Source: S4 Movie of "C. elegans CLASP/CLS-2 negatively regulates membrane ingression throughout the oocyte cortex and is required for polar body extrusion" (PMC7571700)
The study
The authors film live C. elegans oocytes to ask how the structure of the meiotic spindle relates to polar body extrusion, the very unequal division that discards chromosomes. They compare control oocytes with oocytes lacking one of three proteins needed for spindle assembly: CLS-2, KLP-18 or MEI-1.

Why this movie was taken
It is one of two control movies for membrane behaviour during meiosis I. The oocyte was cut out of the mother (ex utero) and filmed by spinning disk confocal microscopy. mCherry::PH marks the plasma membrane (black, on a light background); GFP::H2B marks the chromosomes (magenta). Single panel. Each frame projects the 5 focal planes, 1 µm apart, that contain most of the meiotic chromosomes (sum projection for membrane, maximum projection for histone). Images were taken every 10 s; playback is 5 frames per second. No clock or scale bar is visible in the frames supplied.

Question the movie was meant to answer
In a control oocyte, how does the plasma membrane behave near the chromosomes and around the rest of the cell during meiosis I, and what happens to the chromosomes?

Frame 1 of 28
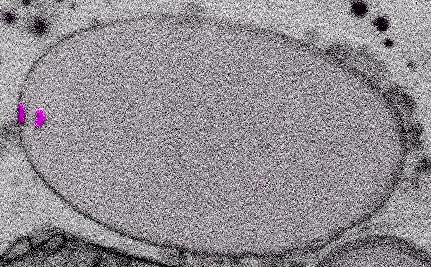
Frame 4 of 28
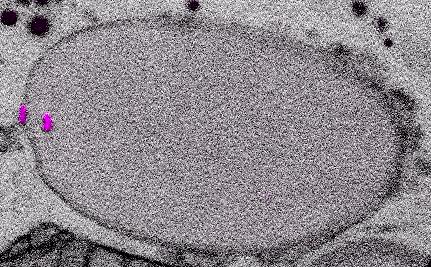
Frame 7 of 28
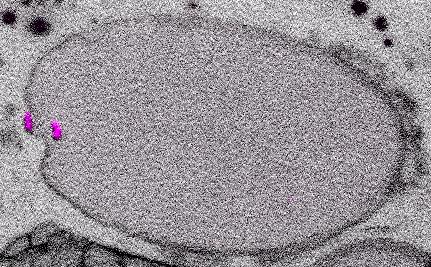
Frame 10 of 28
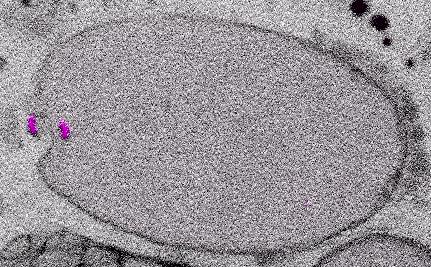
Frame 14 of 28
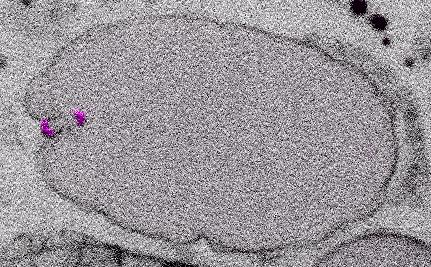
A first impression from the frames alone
A faint GFP::H2B speck travels toward the far pole and speeds up as cortical contraction spreads; it may be the sperm DNA. Seen: a very weak histone-channel speck lies inside the cell in many frames (clearest in 1, 2, 5 to 8 and 10 to 13). Its positions form one continuous path toward the pole opposite the spindle, covering roughly a quarter of the cell's length. It creeps until about frame 10. It then moves several times faster per frame over frames 11 to 13, when distant furrows appear and the anaphase axis swings, and it is not found afterwards. Random noise would not give an ordered path, and the beads outside barely move. Known: sperm DNA lies in the cytoplasm during oocyte meiosis, and meiotic cytoplasm streams. Inference: this may be paternal chromatin carried by streaming or by flow from the contracting cortex. That would make it an accidental flow tracer linking cortical contraction to paternal DNA position. The notes miss it.

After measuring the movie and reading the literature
Likely sperm DNA drifting inside a worm egg
In one worm egg a faint dot in the histone channel, probably the sperm's DNA, is carried in an arc and speeds up during the first division, but sperm DNA is already known to move more at this stage, and the proposed drive by contraction of the egg surface is untested.

Two limits come first. Nothing here identifies the spot as sperm DNA, because there is no sperm marker, raw z-stack or later pronucleus. And no usable contraction curve could be extracted, so the proposed link between cortical contraction and speck speed is untested.

In C. elegans the sperm DNA lies in the egg cytoplasm throughout oocyte meiosis, so a histone-labelled dot far from the oocyte chromosomes is expected. In this one control oocyte such a dot is real. It appears in 13 of 28 frames, 1-8 and 10-14, and the count does not change with threshold. Its positions follow one arc toward and then up along the far cortex; no shuffled order out of 20,000 gave so short a path. It persists one frame longer than first reported. It moves about four times faster over frames 10-13 than over frames 1-10 (ratio 4.0, 3.0-5.5 with position jitter). The early phase is uneven, with a burst at frames 4-6. Outside beads and the far membrane barely move, so this is not drift.

Sperm chromatin in the cytoplasm is the best reading, but the outside beads have the same hue. Dots lying over an oocyte in S23 shifted only about 2-7 px, against about 115 px here, which argues against an attached external sperm. Far-from-spindle interior spots occur in 2 of 4 other movies with these markers, S5 and S7, and only S5 shows a long path. The other control, S3, has no persistent spot, which counts against generality unless its sperm lies outside the five planes.

In S4 the fast phase coincides with visible distal ingressions and the swing of the spindle axis, but all fall in anaphase I. Direct tracking elsewhere shows that sperm, ER and yolk movement all increase at anaphase I (PMC11288632), which accounts for the acceleration. In S5 the spot averages about 18 px per frame while furrows regress and after the outline smooths, so ongoing contraction is not required; rebound flow remains possible.

The source paper does not report the spot: its text mentions sperm only as something to avoid, and its figures for this strain crop to the oocyte chromosomes or draw outlines.

Conclusion: a correct observation in one oocyte of a probably known process, paternal DNA streaming that rises in anaphase I. The contraction link is the only new part, and it is unshown.

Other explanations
1) Flow driven by cortical contraction (first reader), about 0.2 as a major contributor. For: fast frames 11-13 are when distal ingressions become visible and the spindle axis swings. Against: n = 1; both events fall in anaphase I; spindle-side furrowing from about frame 3 brings no lasting acceleration. S5 (1 of 1 movie with a trackable path) moves 4-30 px, mean about 18 px per frame, while furrows regress and after the outline is smooth, so ongoing contraction is not required; rebound flow on relaxation is not excluded.
2) Sperm or debris outside the cell, projected over it, about 0.15. For: histone dots lie over oocytes in S23 and Fig 6, and Methods mention adjacent sperm. Against: of 3 such dots followed in S23, the net shift was about 2, 5 and 7 px in 36 intervals, versus about 115 px here; only 5 planes are projected. A loose particle could still move.
3) Autofluorescent granule or stray oocyte chromatin in the cytoplasm, about 0.13. Colour cannot exclude it; it would also be a streaming tracer.
4) Noise or compression artefact, under 0.02 (shuffle test).

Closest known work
Nearest, opened: PMC11288632. It tracks sperm DNA and mitochondria in live C. elegans meiotic embryos: sperm contents move more in anaphase I than metaphase I, with ER and yolk; circular and long-axis streaming; closest sperm-spindle distance 18 um in 15 control sequences; capture in 12 of 51 mei-1(RNAi) sequences. Same: organism, stage, probable object, speed-up. Differs: in utero, real sperm markers, rise linked to ER dispersal and microtubule-dependent streaming. What is left as new: only the untested contraction link. It cites Panzica 2017 and Kimura & Kimura 2020 for long-distance sperm movement (not opened; not found in searches). PMC6264906 (abstract only): starfish oocyte flows fully determined by cortical contractions. PMC10569601 (opened for sperm and streaming passages): same lab's follow-up on cortical ingression; sperm mentioned only as signal to remove in analysis.

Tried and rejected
Automatic outlines for area and furrow roughness failed: one jumped to outside objects, the other lost the spindle-side membrane from frame 13. So contraction was timed by eye and no correlation with speck speed is claimed. Colour could not separate histone from bead signal. The S9 spot is not claimed as sperm capture: tracking merged with scattered oocyte chromosomes. Faint threshold-2 blobs in S3 and S9 (10 of 31 and 11 of 41 frames) were not linked. My earlier wording that overlying dots 'stay fixed' is narrowed: measured shifts are about 2-7 px.

